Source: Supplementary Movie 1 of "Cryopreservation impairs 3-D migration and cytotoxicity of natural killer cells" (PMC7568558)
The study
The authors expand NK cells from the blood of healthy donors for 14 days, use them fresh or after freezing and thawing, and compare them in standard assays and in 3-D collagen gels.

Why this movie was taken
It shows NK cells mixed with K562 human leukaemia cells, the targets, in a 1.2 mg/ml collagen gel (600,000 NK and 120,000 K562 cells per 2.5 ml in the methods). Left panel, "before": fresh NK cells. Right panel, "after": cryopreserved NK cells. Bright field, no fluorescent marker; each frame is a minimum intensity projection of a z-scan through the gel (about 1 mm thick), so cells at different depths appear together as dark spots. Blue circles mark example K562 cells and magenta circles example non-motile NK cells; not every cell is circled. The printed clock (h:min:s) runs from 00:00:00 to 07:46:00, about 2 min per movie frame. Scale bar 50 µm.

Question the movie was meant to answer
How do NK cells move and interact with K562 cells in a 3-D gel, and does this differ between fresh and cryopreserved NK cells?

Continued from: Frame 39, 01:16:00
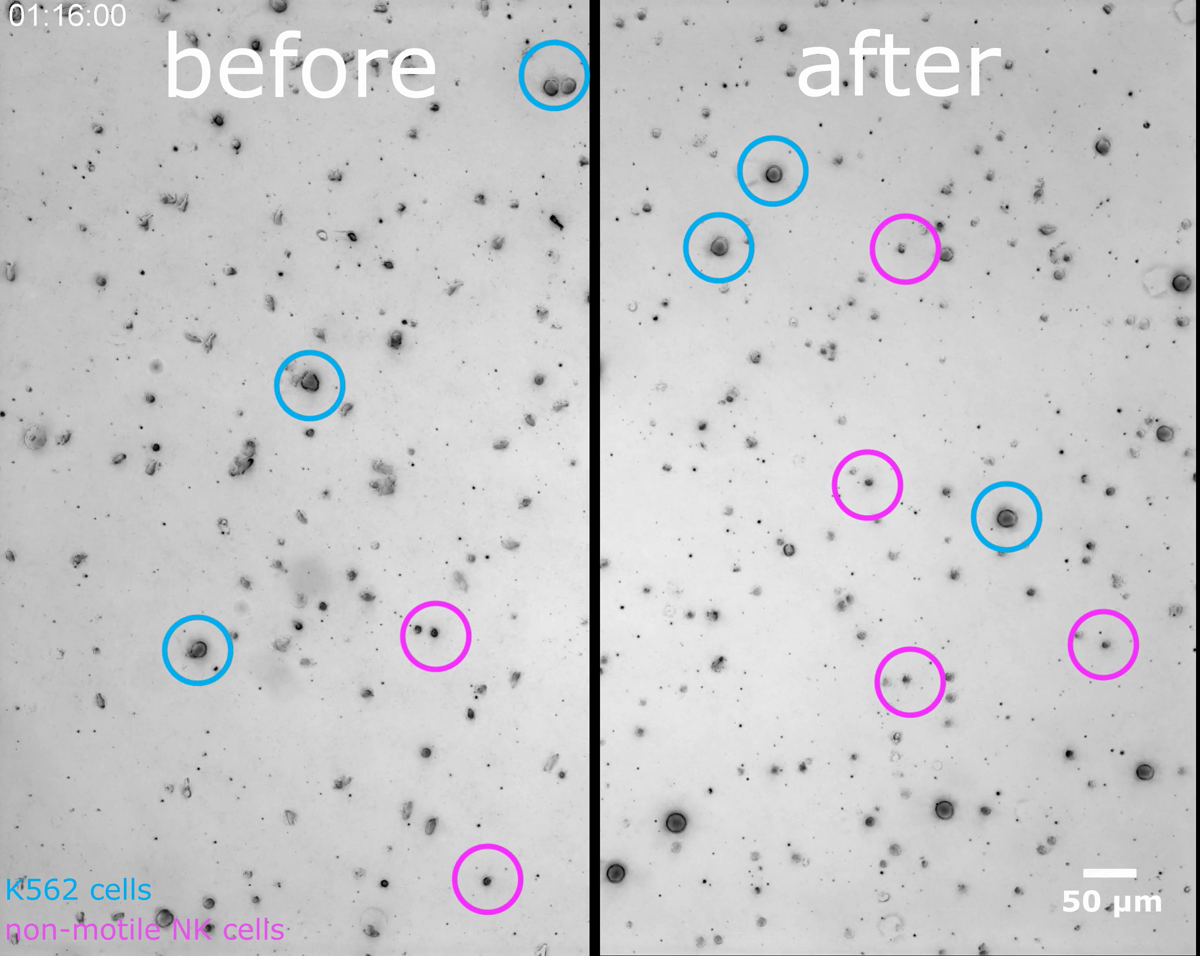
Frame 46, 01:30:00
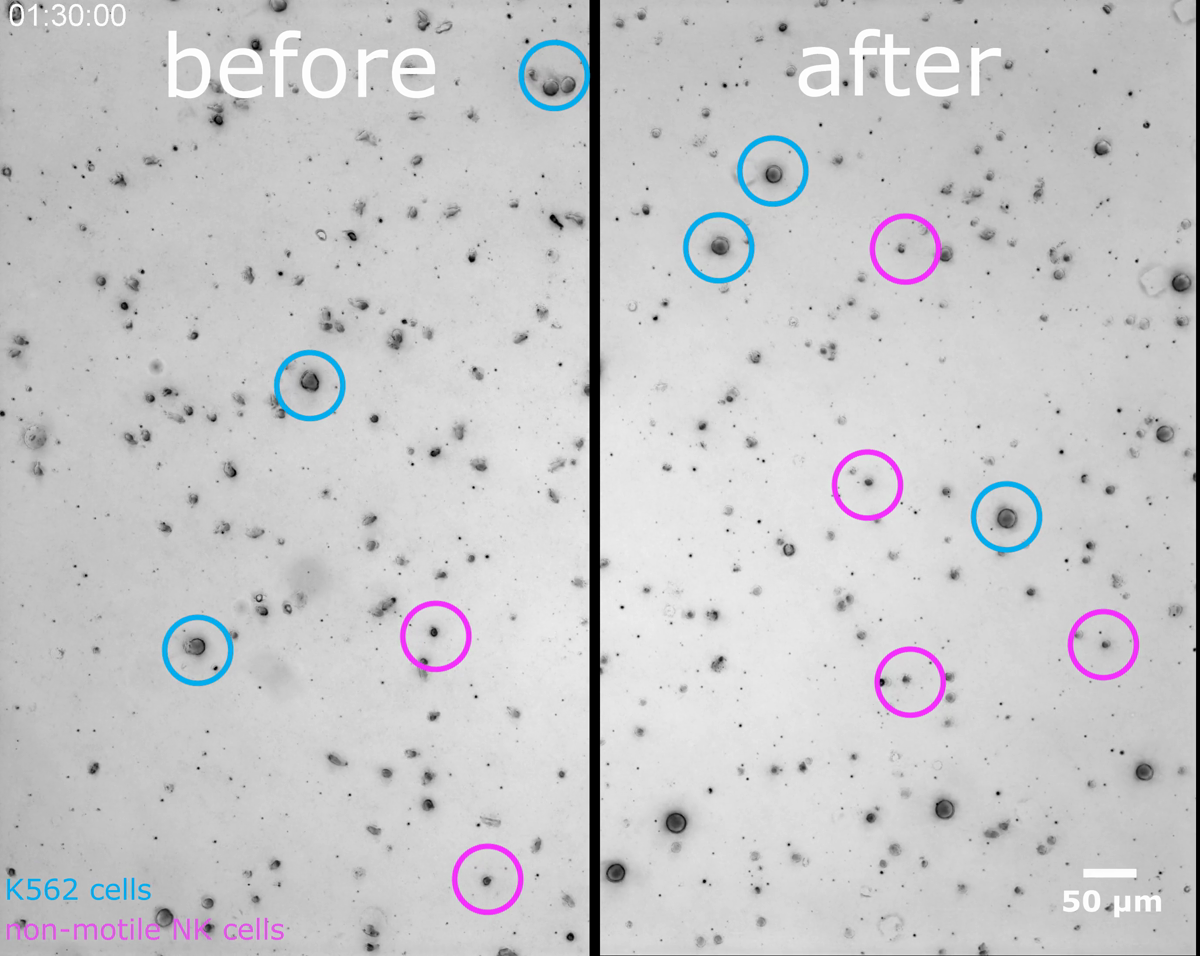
The lower circled K562 starts to change shape after its NK visit, the first lasting change in a fresh-panel target. An NK cell touches its lower left at 1:16; from 1:20 the target is pear-shaped, its dark rim shifts from frame to frame, and ragged, bleb-like material bulges from one side at 1:28 to 1:30. No separate NK cell lies beside it in most of these frames. Either an NK cell has spread on its surface, or the target is blebbing, perhaps from injury; bright field cannot separate these.

The fresh NK gatherings break up within minutes: one has scattered by about 1:24 and the other by 1:30, so they were passing traffic rather than stable clusters. At the angular upper K562 a pale profile lies on its upper side at 1:18, but by 1:30 the target is free and unchanged. The touching pair is intact.

After freezing, small NK cells shift near the upper targets, and a dark one waits a short distance from the lowest circled non-motile NK cell from 1:26 to 1:30. A motile minority persists while most neighbours hold position, and the circled K562 cells gain no clear partner.

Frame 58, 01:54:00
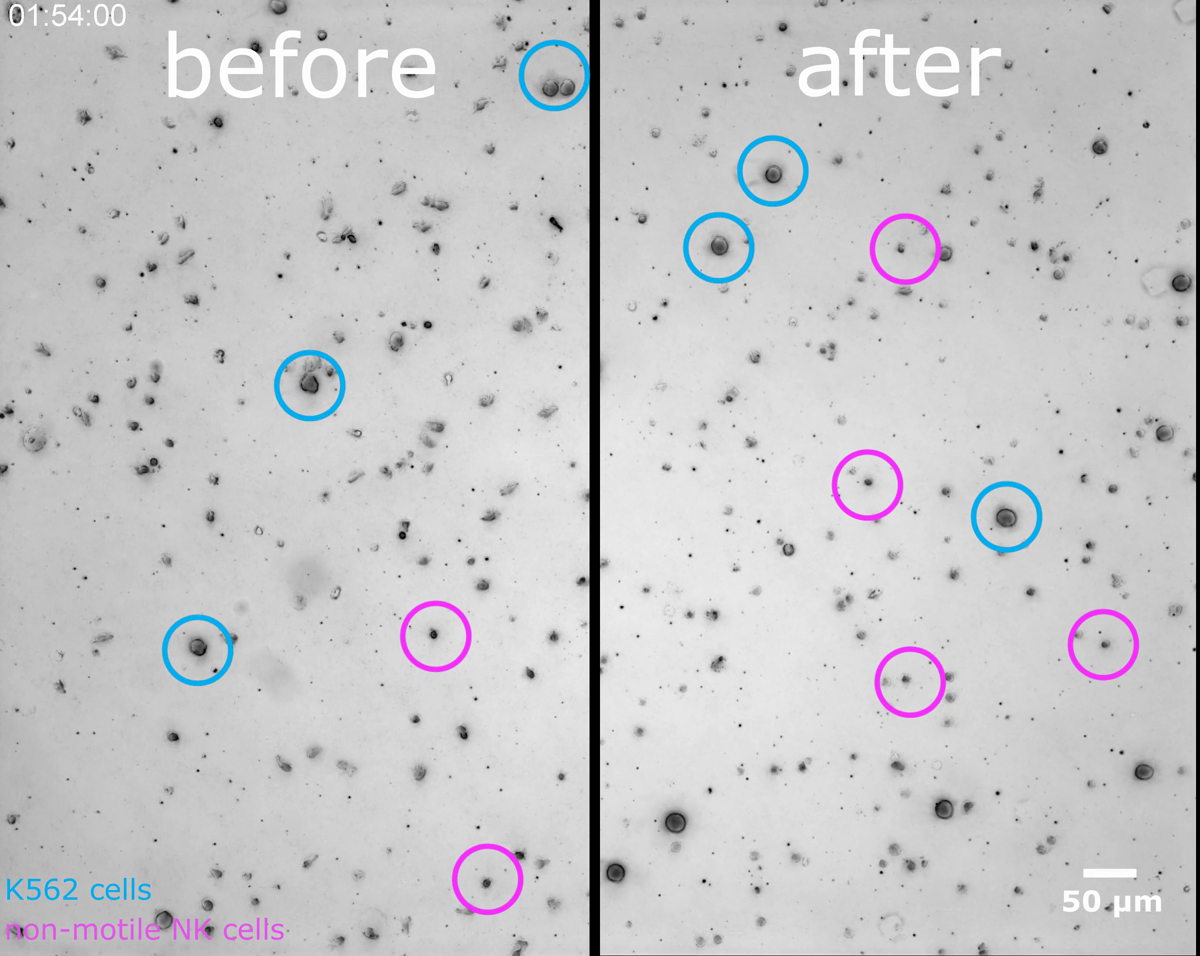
A fresh NK cell holds on to the left K562 of the touching pair for about 15 to 20 minutes, the longest contact so far. It approaches by 1:34, lies against the target's left side to 1:40, moves round to its top by 1:46 and is gone by 1:54, leaving the target round. One cell scanning while adhering is the simplest reading, though a hand-over is possible.

Several fresh NK cells also converge on the angular upper K562, so its visits cannot all be one cell circling. A small dark one touches its lower right from 1:40 to 1:44, at least three profiles surround it at 1:46, and pale, spread cells cover its top at 1:54. The partners reshuffle and the target stays whole.

The lower circled K562 keeps changing shape without an obvious visitor: knobs protrude from its lower side at 1:36 to 1:42, and it is oval at 1:46 and indented at 1:54. Such restless, bleb-like activity could be a response to injury, or an NK cell crawling on its surface.

After freezing, the dark NK cell near the lowest circled one has gone, and the small-cell group near the uppermost one has partly dispersed. Most neighbours stay fixed, and the circled K562 cells remain intact.

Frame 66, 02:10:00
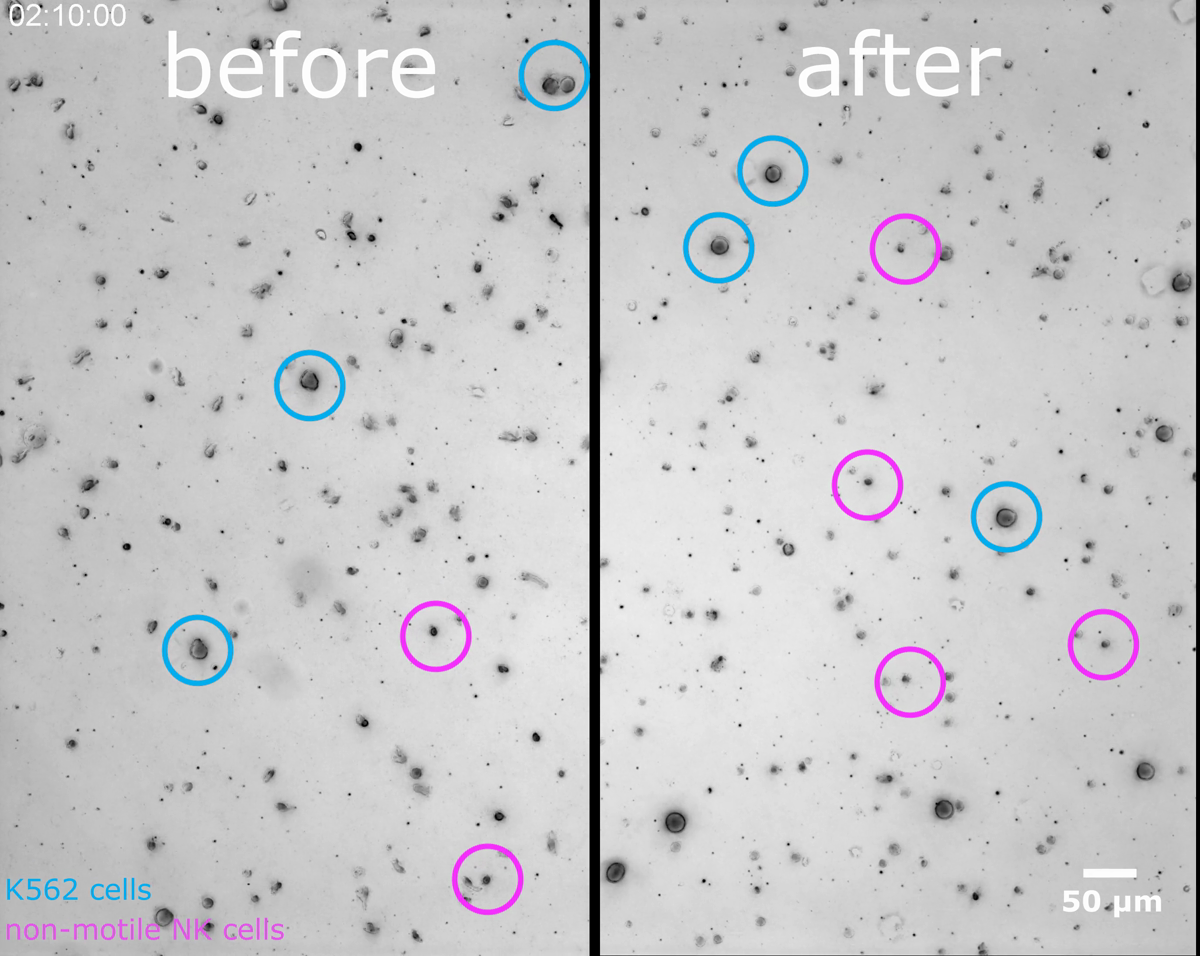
The fresh NK cells renew their contact with the left K562 of the touching pair, and its outline now changes. A pale, elongated NK cell reaches its left side at 2:02 and merges with its edge at 2:04; through 2:10 the target looks lumpy while its partner stays smooth and round. An NK cell spread over the target would look like this, and so would early blebbing.

At the angular upper K562 even the densest gathering disperses. NK cells lie at its upper right at 1:56 and its right side at 2:00 to 2:04, one touches it from below at 2:02, and by 2:08 to 2:10 it is free, with the same outline. This fits transient adhesion or chance convergence better than a stable synapse.

The lower circled K562 continues to remodel with no NK cell visible beside it: a dark cap at 1:58, a rounder profile at 2:04, and a tall, pointed one at 2:10. Each shape lasts only a few minutes, so this is continuous activity rather than one progressive deformation, and it has not broken up.

After freezing, a few small cells shift between targets; one lies beside an uncircled K562 in the lower gel at 2:10. Most stay fixed, and the circled K562 cells gain no clear partner.

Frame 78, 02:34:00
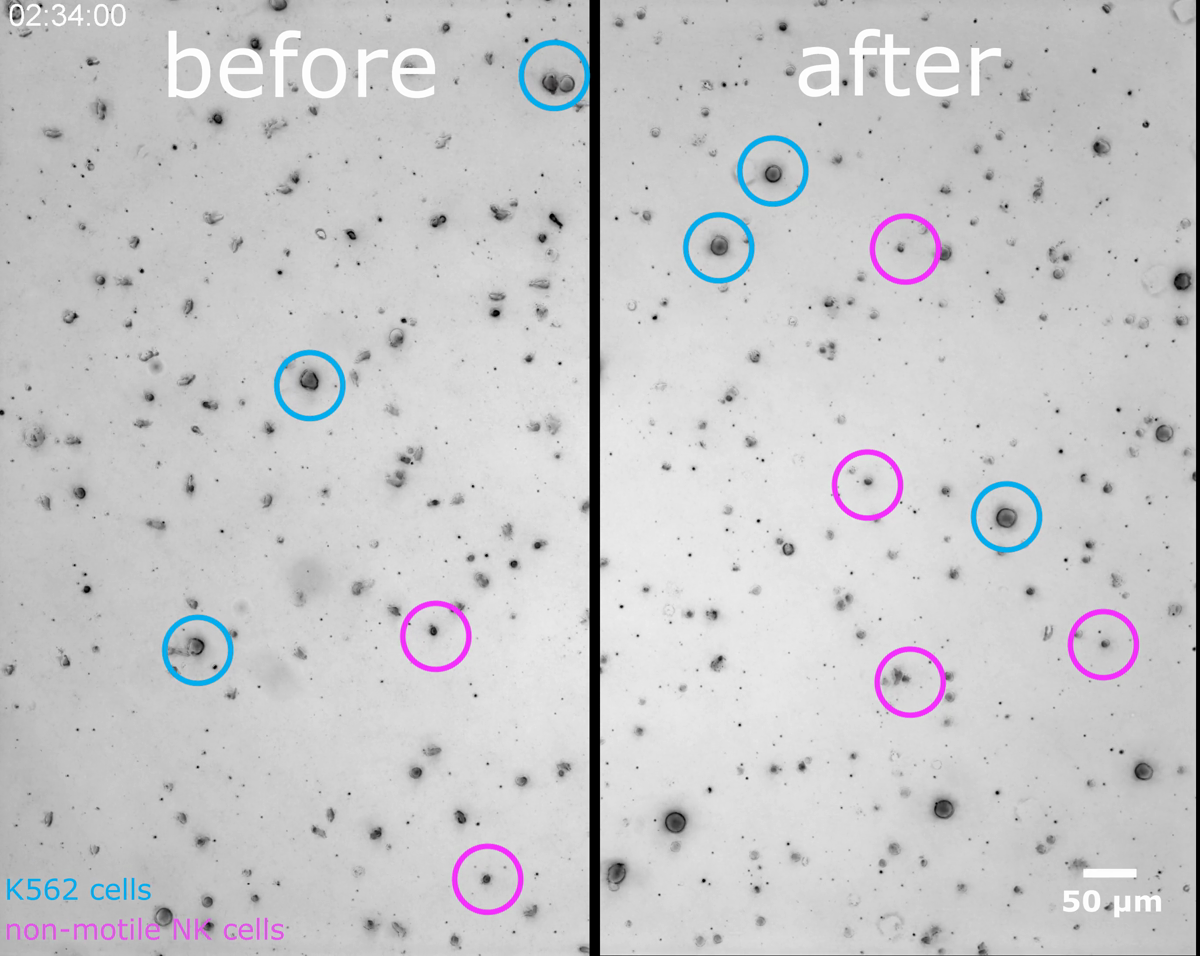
The left K562 of the fresh touching pair is the target most affected in this interval. It is strongly lobed from 2:14 to 2:26 and still uneven, with a pointed lower end, at 2:34, while its partner remains a smooth sphere. About half an hour of irregularity since an NK cell joined it suggests lasting NK adhesion, target blebbing, or both.

The lower circled K562 also stays restless between visitors, changing outline in almost every frame. A real visitor then arrives: a pale NK cell approaches from below at 2:28 and lies along its lower left from 2:32 to 2:34. The angular upper K562 is left alone from 2:08 and does not change. NK cells flank the upper circled non-motile NK cell around 2:22 to 2:26 and move on without it, which points to an intrinsic failure to move.

After freezing, an uncircled K562 at the lower left is oval by 2:10 to 2:18 and pushes out bleb-like material at its lower end by 2:24 to 2:34, with no NK cell seen near it. Intrinsic activity therefore seems likelier than attack. A small NK cell reaches the lowest circled non-motile one at 2:30 and lies against it by 2:34.

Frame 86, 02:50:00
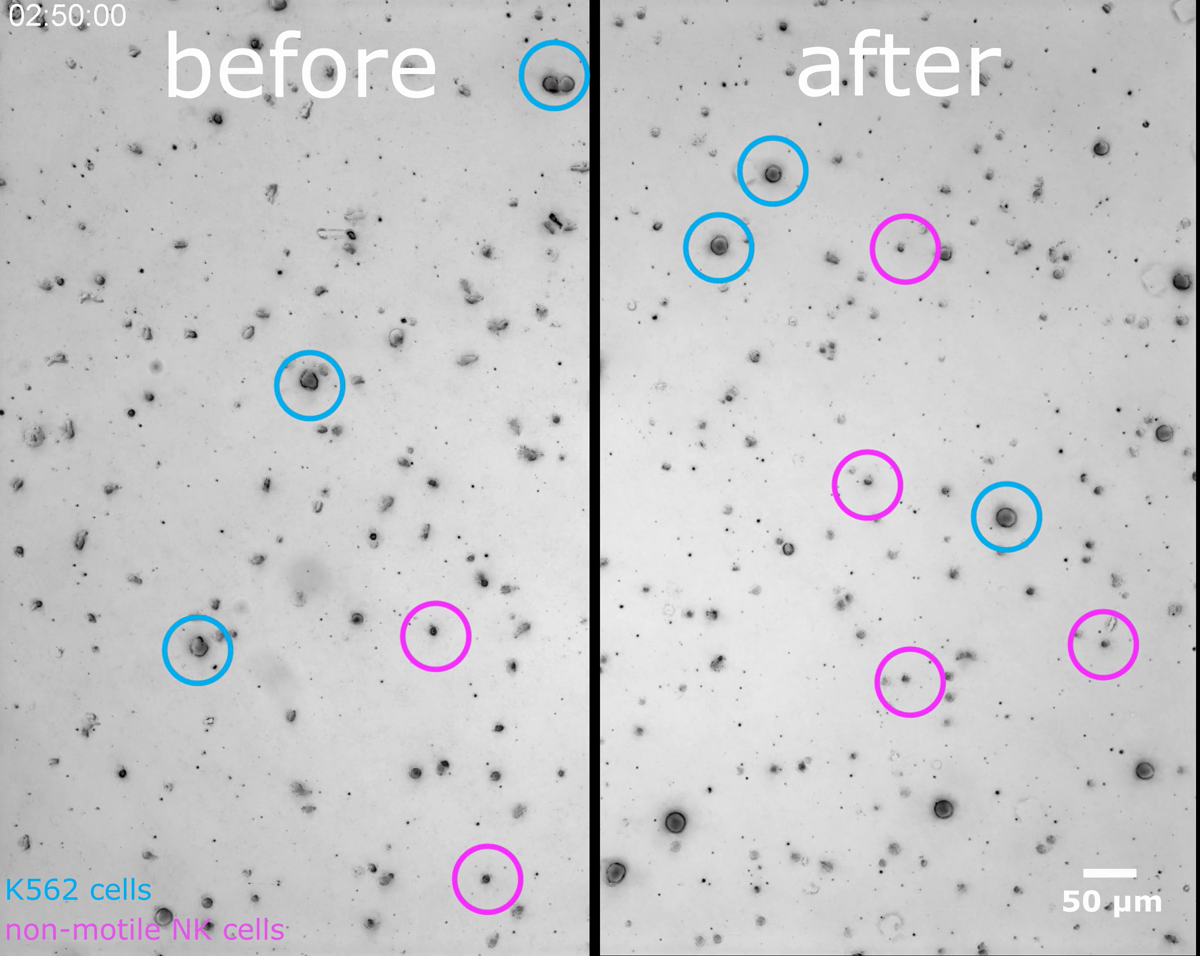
The fresh NK cells keep probing, while two targets remain in an unsettled state. At the lower circled K562 the pale NK cell leaves by 2:38 to 2:40, but the target does not become still: its outline is rounded at 2:40, narrow at 2:42, sideways at 2:44 and notched at 2:50. So the material along its side was a visitor, while its own changing shape continues without one. The left K562 of the touching pair still carries dark material along its lower edge at 2:46 to 2:50, whereas its partner is smooth. The lull at the angular upper K562 ends when a pale NK cell arrives at its right by 2:46 and lies at its upper right at 2:50; the target's outline is unchanged.

After freezing, the lower-left uncircled K562 keeps a ragged, blebbing lower end to 2:50, and no NK cell touches it. Another uncircled K562 at the upper right shows a rough, scalloped edge at 2:30 to 2:50, also without a visible NK partner. K562 cells can therefore bleb here without an attack. The small cell beside the lowest circled NK cell has left, and a pale elongated one has reached the rightmost circled NK cell. The minority still crawls, while most neighbours remain fixed.

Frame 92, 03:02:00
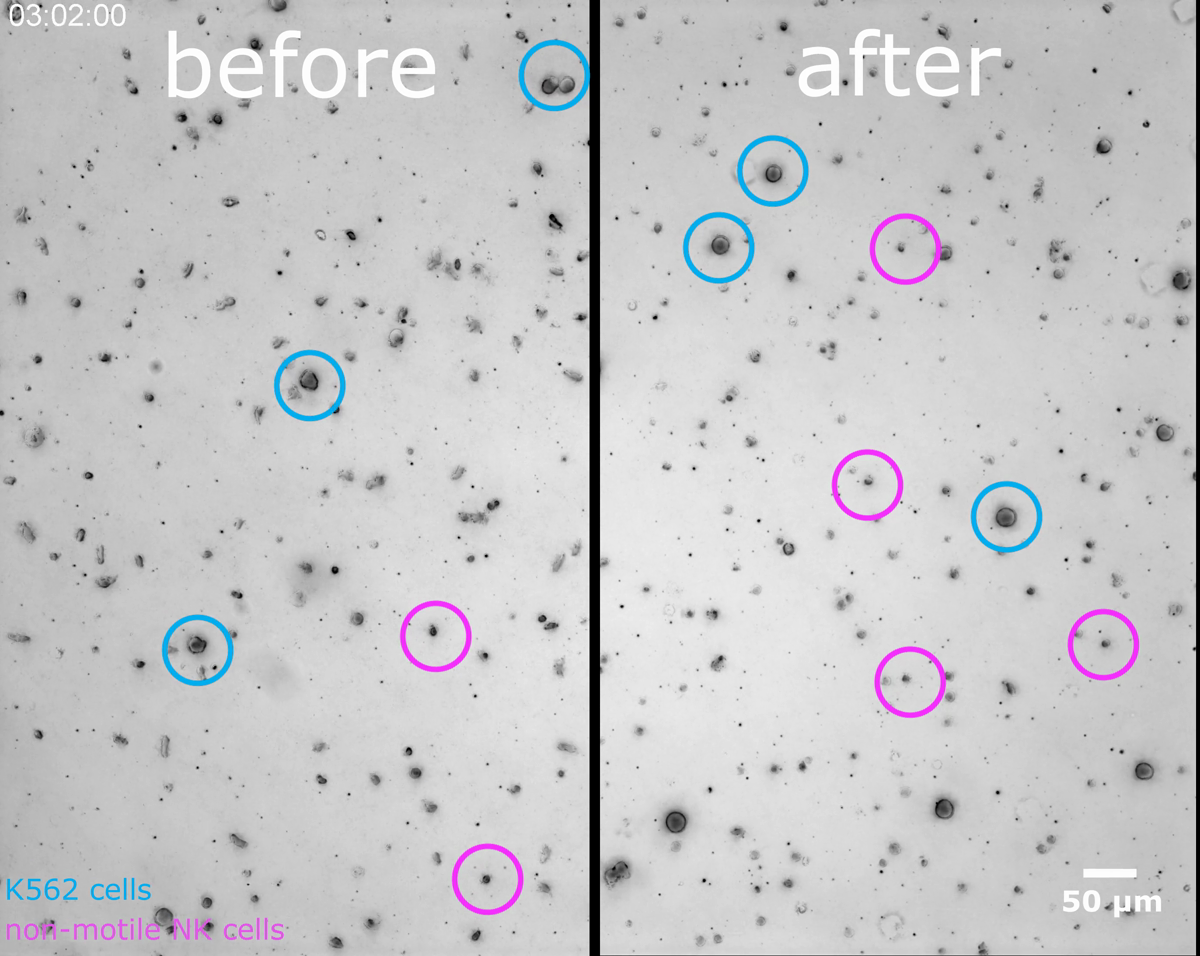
A lightly visited K562 beside the cryopreserved NK cells is probably dividing. The uncircled target at the lower left, ragged at one end since about 2:24, elongates from 2:56 to 3:00 and by 3:02 is pinched in the middle, with small blebs at its surface, giving two lobes. In other dividing cells blebs form at the poles in anaphase as the furrow ingresses (PMC8065111). No NK cell lies beside it, so attack is the weaker explanation, though bright field does not show the chromosomes.

In the fresh gel a single NK cell is probably crawling round the angular upper K562. The pale profile moves in order from the upper right at 2:50 over the top at 2:52, to the upper left at 2:54, down the left side from 2:56 to 3:00, and to the lower left by 3:02. This steady progression favours one cell scanning the surface, but a narrow gap opens from about 2:58, so contact may already be ending. The target keeps its outline. NK profiles also reach the left cell of the touching pair (2:58 to 3:02) and the lower circled K562, which still changes shape.

The elongated thawed NK cell beside the rightmost circled one has left, and most neighbours remain fixed.

